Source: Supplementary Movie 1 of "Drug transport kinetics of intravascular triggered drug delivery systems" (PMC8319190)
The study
The authors build a computer model of drug delivery by carriers that release their load inside blood vessels, and measure its parameters and test it by intravital confocal microscopy of Lewis lung carcinoma tumours in dorsal skin-fold window chambers of anaesthetised C57BL/6 mice.

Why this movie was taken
It is the recording with free dye, not packed in liposomes. Carboxyfluorescein (green), a small dye used as a stand-in for a drug and chosen because cells take up very little of it, is given intravenously as one bolus (8 µmol/kg). The window is kept at 37 °C. Single panel; green signal reports dye, whether in the vessels or in the tissue outside them. Images every 4 s, starting before injection; the movie is said to show the first 2 min of a 20 min dataset, but the file has 60 frames, more than that interval would give, so exact frame times are uncertain. No clock is printed. Scale bar 200 µm.

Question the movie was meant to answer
How does the dye signal inside and outside the tumour vessels change over time after injection?

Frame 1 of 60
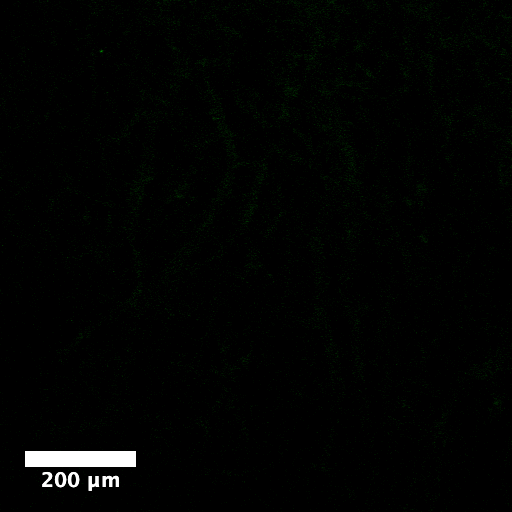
The system is a living Lewis lung carcinoma fed by its own blood vessels, and the experiment will test how quickly a small molecule in the blood crosses into the tissue and leaves again. Endothelial cells line the vessels; outside them lie interstitial fluid, matrix and packed tumour cells. Tumour vessels are typically tortuous, unevenly perfused and leaky. Carboxyfluorescein is small enough to pass between endothelial cells, driven mainly by the plasma-to-tissue concentration difference. Because cells take up very little of it, dye that escapes should stay mostly in the interstitium, and as the kidneys clear the plasma, the gradient can reverse and draw some back.

At this moment the tumour is essentially free of dye, as expected before the bolus arrives. The tissue is nearly dark, and only a barely detectable signal follows branching tracks a few tens of micrometres wide, which converge like a vessel network. That trace is probably autofluorescence of plasma or vessel wall, or leftover dye from an earlier injection; a first wisp of the bolus is less likely but cannot be excluded from one frame. These tracks suggest where vessels run, but not yet which of them carry flow. This frame is the baseline for later vessel and tissue signal.

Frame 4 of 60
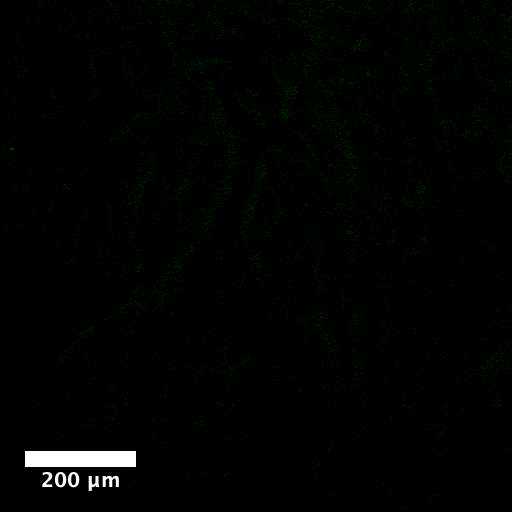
The tumour is still waiting for the dye: neither its vessels nor the tissue between them has gained signal beyond flicker, so the baseline holds.

The faint branching tracks stay in the same places and at about the same strength over these four frames. That weakens the idea that they were a first wisp of the bolus, because an arriving bolus should brighten perfused vessels sharply, usually within seconds of reaching the tumour's feeding vessels. A steady background source, such as autofluorescence or a little dye already in the plasma, fits better. Leftover dye trapped in the interstitium is less likely, since it should make the tissue between the tracks glow rather than the tracks themselves.

The stable trace therefore gives a usable zero for both compartments, but it says nothing yet about flow or wall permeability. Whether the dye has not been injected or is still in transit from the injection site cannot be told here.

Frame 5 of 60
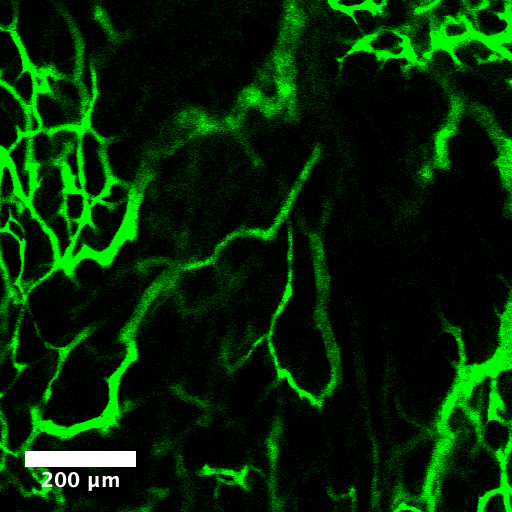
The bolus has reached the tumour: within one frame interval, carboxyfluorescein carried in plasma fills a branching vessel network that was dark before. Such speed fits delivery by blood flow, as diffusion through tissue could not cover hundreds of micrometres in seconds. The signal still has crisp, vessel-shaped edges and the tissue inside the meshes remains nearly dark, so little dye has crossed the endothelium, though the plasma-to-tissue gradient is now steep.

Filling is uneven. Dense, interconnected meshes toward the edges of the field are brightest, while the central region holds a few long, winding vessels and large dark areas. Those areas may be poorly vascularised, slow to fill, or supplied by vessels outside the focal plane, which could also explain the dim, blurred segments. The brightest vessels look saturated, hiding their true dye levels.

Most of the faint baseline tracks do not coincide with these first-filled vessels; many run through areas that are still dark. They may therefore mark vessels the dye has not yet reached, although a shift of the imaged plane cannot be excluded from this frame alone.

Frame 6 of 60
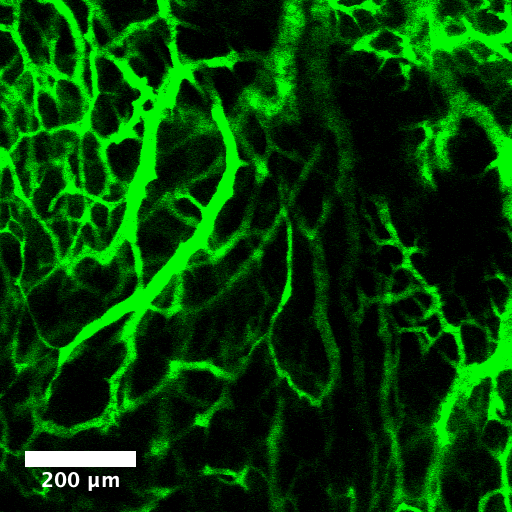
The dye front is moving through the circulation in sequence, so vessels fill and empty at different times. The dense left mesh and the long winding vessel that filled first have already dimmed, while two broad trunks beside them, almost unfilled a frame ago, are now saturated. Falling signal upstream and rising signal downstream fit a first pass, with the concentrated plasma followed by more dilute blood. The late, wide trunks, joined by smaller branches, are probably collecting venules and the early winding vessel a feeder, though flow direction is not visible. The trunks lie along some of the clearest faint tracks seen before injection, so those tracks did mark real vessels. Vessels such as the hairpin loop right of centre stay in place, so a large focal shift is unlikely.

Finer branches right of centre also fill now, so part of the central darkness was slow filling; other areas, notably toward the upper right, stay dark. A faint haze has appeared within the left mesh, possibly early leakage, but out-of-focus vessels could also give it. Most dye still appears intravascular.

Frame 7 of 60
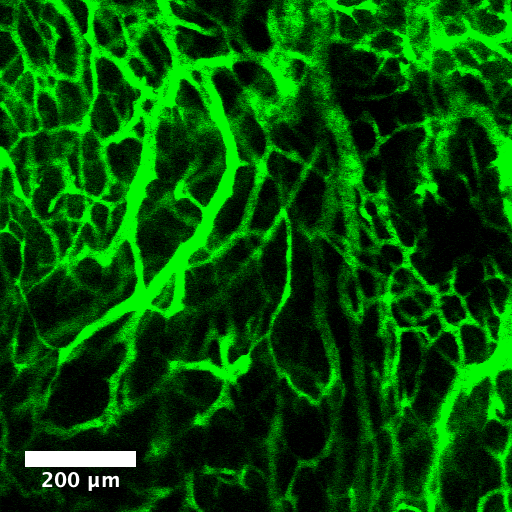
Dye-bearing plasma is now reaching the tumour's slower paths, so perfusion is becoming more complete while remaining uneven. Right of centre, fine branches that were missing or faint one frame ago join into a capillary-like mesh, and the broad, blurred vessel beside it brightens. A short branched segment below the central trunks also fills. These beds probably lie at the end of longer or higher-resistance routes, although a small focal change could also bring some branches into view.

Thin vessels now cross parts of the dark upper right, so the earlier darkness there was partly delayed filling; a core further down remains dark. The two broad trunks stay largely saturated, so whether their dye is rising or falling is hidden. The wider limb of the hairpin loop dims in its upper part but brightens near the bend with the thin limb, as expected if concentrated plasma enters it from the thin limb.

Haze in the left meshes grows by more than half in this interval although the vessels around it, filled two frames ago, do not brighten. That makes early leakage more likely there, though deeper vessels still filling out of focus could add to it; most vessel edges remain sharp.

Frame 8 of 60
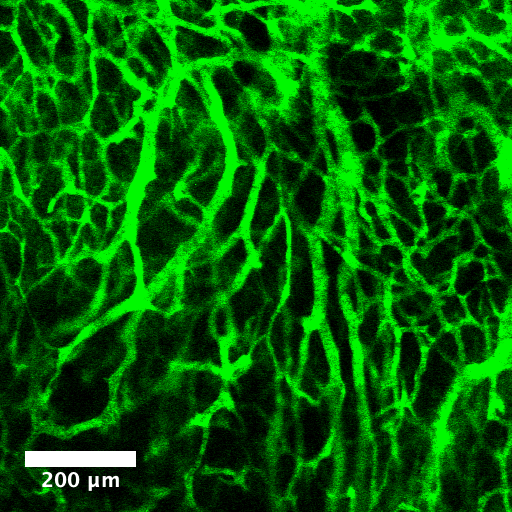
Dye-bearing plasma now reaches the late part of the network while early beds wash out. Right of centre, two long parallel vessels that were dim a frame ago brighten along much of their length, and the dark core to their right becomes crossed by a fine, capillary-like mesh. That core was therefore mainly slow to fill rather than avascular. The left of the parallel vessels is the hairpin's wider limb. Its upper part brightens about fourfold although the thin limb does not, so most of its new dye probably comes from other tributaries; a side branch now joins it low down. This fits a vessel draining several beds with different transit times.

On the left, the inner, curved trunk loses saturation, most clearly in its lower half, and parts of the adjoining mesh dim, as expected when more dilute blood follows the first pass. The outer trunk still looks largely saturated. This is one frame only, so it may not be lasting washout.

Spaces within the newly filled mesh stay dark, so dye there is still largely intravascular, whereas haze in the left meshes keeps strengthening while their vessels do not.

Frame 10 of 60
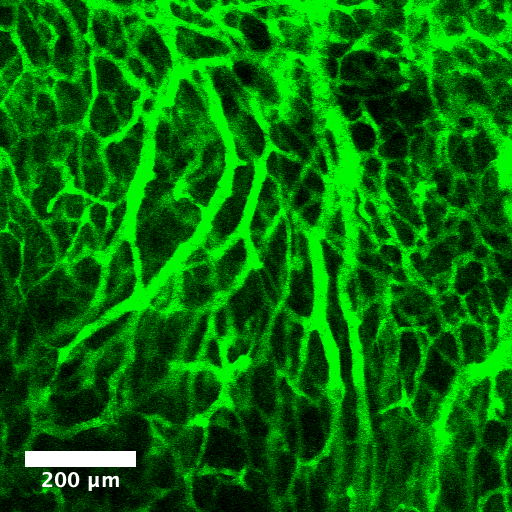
Dye is now clearly building up in the tissue while plasma collects in the tumour's wider, probably draining, vessels. The spaces between vessels nearly double in signal over these two intervals. At left, the meshes filled first keep gaining haze while their own vessels dim slightly. Out-of-focus light from those vessels should not rise as they dim, so carboxyfluorescein crossing the endothelium down its steep gradient is the likelier source, with late-filling deeper vessels as a possible addition. The gain is fast: about 20 s after dye arrival the haze is already widespread, though some spaces remain dark.

The long parallel vessels right of centre, patchy before, become saturated along much of their length over two successive frames. The thin limb of the hairpin beside them dims at the same time, and much of the fine mesh further right loses contrast. This order fits a feeder-to-venule passage, although blurring and the appearance of a few new thin segments suggest that a small focal shift contributes.

The inner left trunk has regained saturation in its lower half, so its dip at frame 8 was not lasting washout; uneven inflow, recirculating dye or focus could explain it.

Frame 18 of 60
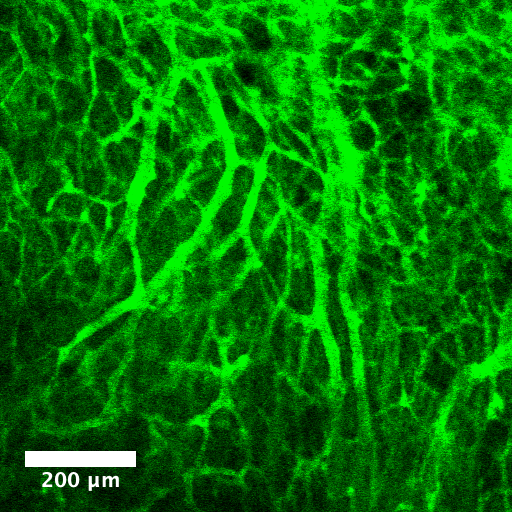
The tumour is passing from bolus filling to exchange: plasma dye falls while dye builds up in the tissue, and the build-up is already slowing. Thin vessels and fine meshes dim gradually, and the outer left trunk and the long parallel vessels lose part of their saturation. Meanwhile the spaces between vessels, including those around the central loop and at upper right, brighten by about 60%, most of it in the first half of this interval, and by its end they gain only 1-2% per frame. Out-of-focus vessels should dim along with the sharp ones, so this opposite trend strengthens the case for leakage across the endothelium. The plasma fall probably reflects mixing into the whole blood volume and loss into tissues throughout the body, with kidney clearance beginning.

The haze is uneven and some rounded spaces stay much darker than their surroundings, so either dye is still spreading or parts of the tissue offer it little room. Saturation still hides the true decline in the widest vessels.

A short stub from the central loop now appears as a bridge to the neighbouring vessel, and an oblique branch beyond it sharpens. Since nearby vessels were already filled, a small focal shift is likelier than new flow, and may also contribute to the left trunk's patchy upper part.

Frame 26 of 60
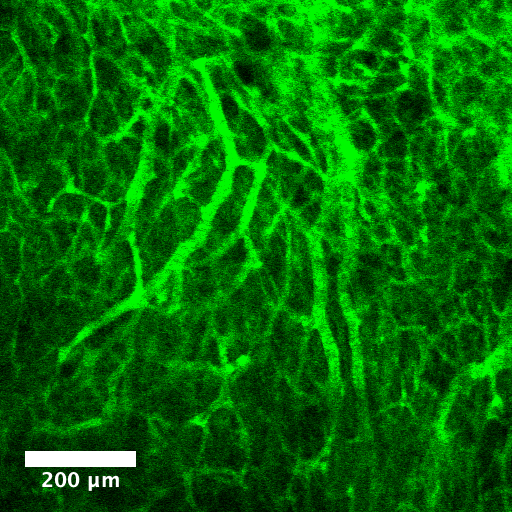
Exchange has reached its turning point: the interstitium stops gaining dye over most of the field while plasma keeps falling. Tissue between vessels is level from the start to the end of this interval, with a shallow maximum about 65-70 s after the dye arrived, whereas unsaturated vessels lose roughly 15%. Only the upper right still gains, by nearly a tenth. Fine vessels there brighten slightly too, which falling plasma cannot explain, so slight movement into focus probably adds to any real late uptake.

Most larger vessels still outshine nearby tissue, but that does not fix the direction of exchange. Dye excluded from cells occupies only part of the tissue volume: in other mouse tumours the extracellular space is about 36-60% (PMC10154396). Tissue can therefore be near balance with plasma while looking less than half as bright.

The upper part of the outer left trunk and its link to the loop fade much more than the loop itself. Because plasma should by now be fairly well mixed, such a local loss fits tissue or focal drift better than washout, although locally reduced flow remains possible.

Some rounded spaces, mostly 40-50 µm wide, stay about half as bright as their surroundings. They may be compact cell clusters, or fat cells of the skin-fold, that largely exclude the dye.

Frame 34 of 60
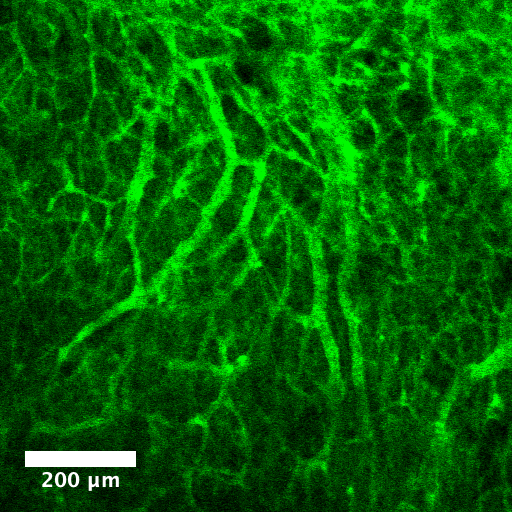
The interstitium now begins to lose dye signal along with the plasma. Tissue between vessels dims by about 7% over this interval and unsaturated vessels by about 9%, so their ratio hardly changes; around the loop and low in the field the tissue loss is 7-8%, while the upper right only levels off. The central loop's wider limb and the long parallel vessels lose most of their saturation progressively. Because saturation had hidden earlier loss, this is a clearer view of the plasma decline, probably from continued distribution into body tissues and kidney clearance.

A small dye that crosses the wall in seconds should follow plasma down in this way, with some interstitial dye returning to the blood. Less out-of-focus vessel light, photobleaching or focal drift could give the same dimming, so return is likely but not proven. The larger vessels still outshine nearby tissue, which is expected even near balance if dye fills only the space outside cells. The narrower limb stays brighter than the wider one, which probably reflects depth or focus as much as dye content.

The rounded dark spaces persist, supporting partial exclusion of dye rather than slow filling. A branch above the loop sharpens while fine segments at lower right fade, consistent with slight focal drift.

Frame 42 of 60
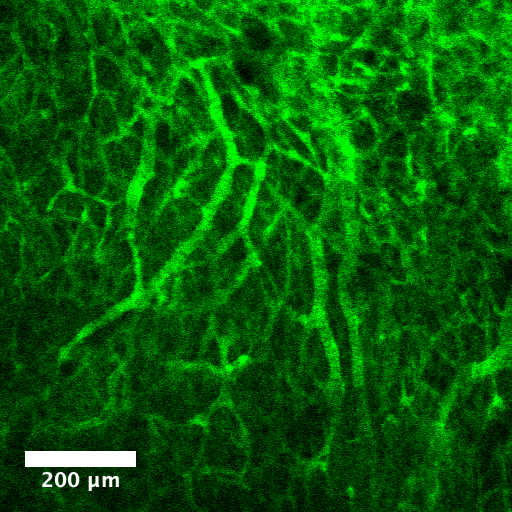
The tumour is in a shared slow decline: plasma and interstitium lose dye signal together. Unsaturated vessels dim by about 9% and tissue between them by about 7%, so the tissue-to-vessel ratio stays nearly constant. That is what a small, permeable dye near exchange balance should do, with interstitial dye following plasma down. The long parallel vessels, especially the right one, and the central loop's wider limb fade further. Photobleaching should hit stationary tissue dye harder than plasma renewed by flow, so the constant ratio weakens it as the main cause; out-of-focus vessel light and focus remain possible contributors.

The upper right stays the brightest and loses least, about 4% against 8% low in the field. Its fine vessels are also brighter and fade less, and its tissue-to-vessel ratio is close to that elsewhere. Because all vessels should carry much the same plasma by now, depth, focus or overlapping capillaries probably explain much of this difference, although denser vessels with more exchange surface could contribute. The rounded dark spaces there stay about half as bright as neighbouring tissue and have changed little, further supporting dye exclusion.

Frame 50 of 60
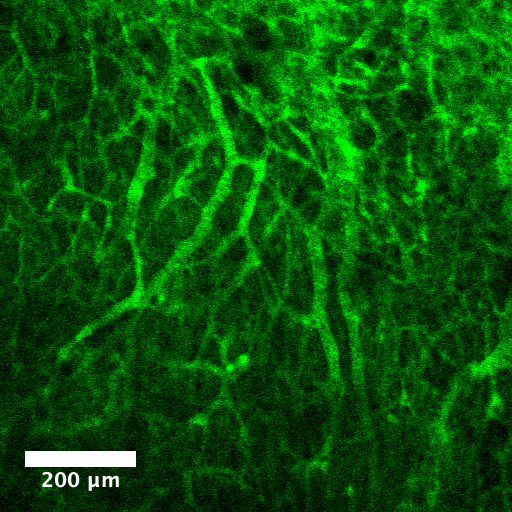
The tumour continues its shared slow decline, with no new filling: tissue between vessels and the unsaturated vessels each lose about a tenth of their signal. The outer left trunk, the loop's narrower limb and the vessel above the two limbs, among the last still near saturation, also dim, so the fall is common to the larger vessels, as expected when well-mixed blood becomes more dilute everywhere.

Tissue low in the field dims by about 10%, more than the upper right, which loses about 6%. The densely vascularised tissue is therefore not the first to follow plasma down; if anything it lags, although its vessels fade less as well, so focus may explain the difference. Parallel loss from vessels and tissue fits interstitial dye returning to the blood as plasma falls. Net return cannot be separated here from a smaller out-of-focus contribution, and most vessels still outshine their surroundings.

A fine link beside the loop, a thin vessel at far upper left and an arched one at upper right sharpen while lower-left segments blur. With plasma dye falling, this points to slight focal drift, not newly opened vessels.

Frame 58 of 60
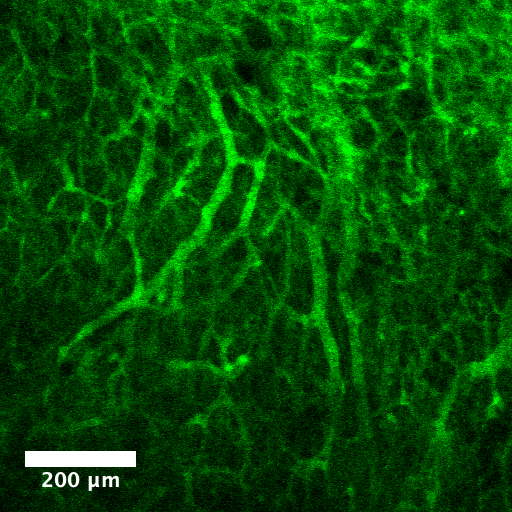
The tumour keeps losing dye from both compartments: tissue between vessels and unsaturated vessels each dim by about 8%, and the tissue-to-vessel ratio is unchanged. Tissue loss is general, about 9% low in the field and beside the loop and 7% at upper right. Plasma and interstitium therefore probably stay close to balance, with slow net return of dye to the blood as the plasma is cleared, though fluorescence alone mixes dye content with depth and focus.

The local vessel changes are probably mostly focal. The central loop's wider limb becomes sharper and slightly brighter, while the upper end of the vessel joining both limbs above fades strongly. Fine segments emerge below the loop, at the top of the left parallel vessel and at upper right. Well-mixed plasma should not gain dye in one limb while losing it in a connected vessel, so slight tissue drift fits better than altered flow. Single vessels are therefore a poor gauge of plasma dye; the dimming shared by the larger vessels is better evidence.

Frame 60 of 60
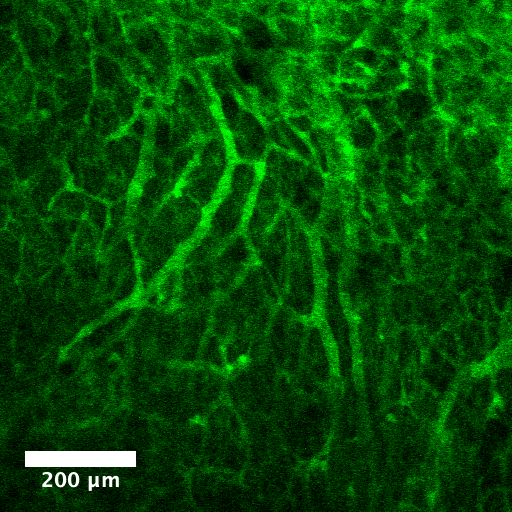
The tumour shows no new exchange event in these last two intervals; plasma and interstitium go on losing a little dye signal together, by about 2-3%, at nearly the same pace as before. Small changes in the fine branches are no larger than flicker and slight focal drift, and the larger vessels still outshine most nearby tissue.

Over the whole movie, the vessels fill within seconds by blood flow, unevenly from bed to bed. The interstitium brightens over the next half minute to its maximum about 65-70 s after dye arrival, then loses about 30% by the end, in parallel with the unsaturated vessels. This is expected of a small dye that crosses the endothelium quickly and then follows its falling plasma supply, so net transfer has probably turned slowly back toward the blood. The movie does not prove that, because tissue never becomes brighter than the vessels and out-of-focus vessel light would decline in parallel too. The rounded dark spaces stay about half as bright as their surroundings, consistent with cells largely excluding dye.

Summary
The tumour receives dye by blood flow, passes it quickly across leaky endothelium into the interstitium, and then loses it from both compartments together. Times assume the stated 4 s per frame. The file holds 60 distinct frames, so it probably spans about 4 min rather than 2. The tumour is almost dye-free in frames 1–4, apart from faint tracks that match vessels filling later, such as the broad trunks; they probably reflect weak signal from plasma or vessel wall. At frame 5 (about 16 s), the bolus fills the first vessels within one interval. Other beds fill by about frame 10 (36 s), while some early vessels dim. Tissue between vessels reaches half its maximum by frame 9 (32 s), 90% by about frame 14 (52 s) and its peak around frames 21–23 (80–88 s). It then falls by about 31% to frame 60 (236 s), in parallel with the unsaturated vessels, probably as plasma is diluted through the body and cleared by the kidneys.

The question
The movie answers this partly. Vascular dye rises within seconds (frames 4–6), peaks at different times in different beds (frames 5–12), then declines. Extravascular dye starts near baseline and rises steeply over frames 6–14; by frames 7–10 it is rising in the left meshes while their own vessels dim, which favours leakage over out-of-focus light. It plateaus over frames 18–26 and then declines. The tissue-to-vessel ratio climbs until about frame 30 and is constant afterwards, as expected near exchange balance, so some dye is probably returning to the blood by the end. Brighter vessels do not exclude this: dye kept out of cells has only the extracellular space, about 36–60% of volume in other mouse tumours (PMC10154396). Such return can be fast. In the same study's fast-release liposome movie, tissue signal halves in about 70 s once plasma signal falls. Photobleaching is unlikely to dominate here, since it should lower tissue more than flowing plasma, but out-of-focus vessel light could mimic a parallel decline. Saturation hides the true vascular peak, and focal drift alters single vessels. Exchange rates need calibrated data from the full 20 min.

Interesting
First, vascular beds fill in sequence over about five frames, suggesting parallel routes with different transit times, so drug carriers would reach regions unequally. I am confident of the staggered filling, less so of which vessels are feeders or drains. The hairpin right of centre is the best case: its thin limb is bright first, and its wider limb fills three frames later, becoming the left of the long parallel vessels and apparently collecting from several beds. Fast volumetric imaging with labelled red cells would test this.

Second, tissue at upper right peaks later (frames 26–30) and has lost only about 19% by the end, against 34% low in the field. Late perfusion or stronger retention could explain this, but my confidence is low: vessels there also fade less, although they should carry the same plasma, and the tissue-to-vessel ratio is similar in both places, so focal drift probably contributes. A large, non-leaking co-injected tracer imaged in depth would separate these.

Third, rounded spaces, mostly 40–50 µm wide, stay about half as bright as the hazy tissue around them. They are not dye-free in the image, but part of their signal may come from other depths. Partial dye exclusion is likely; whether they are fat cells or compact tumour-cell clusters is a guess. Lipid and tumour-cell labels would distinguish them.

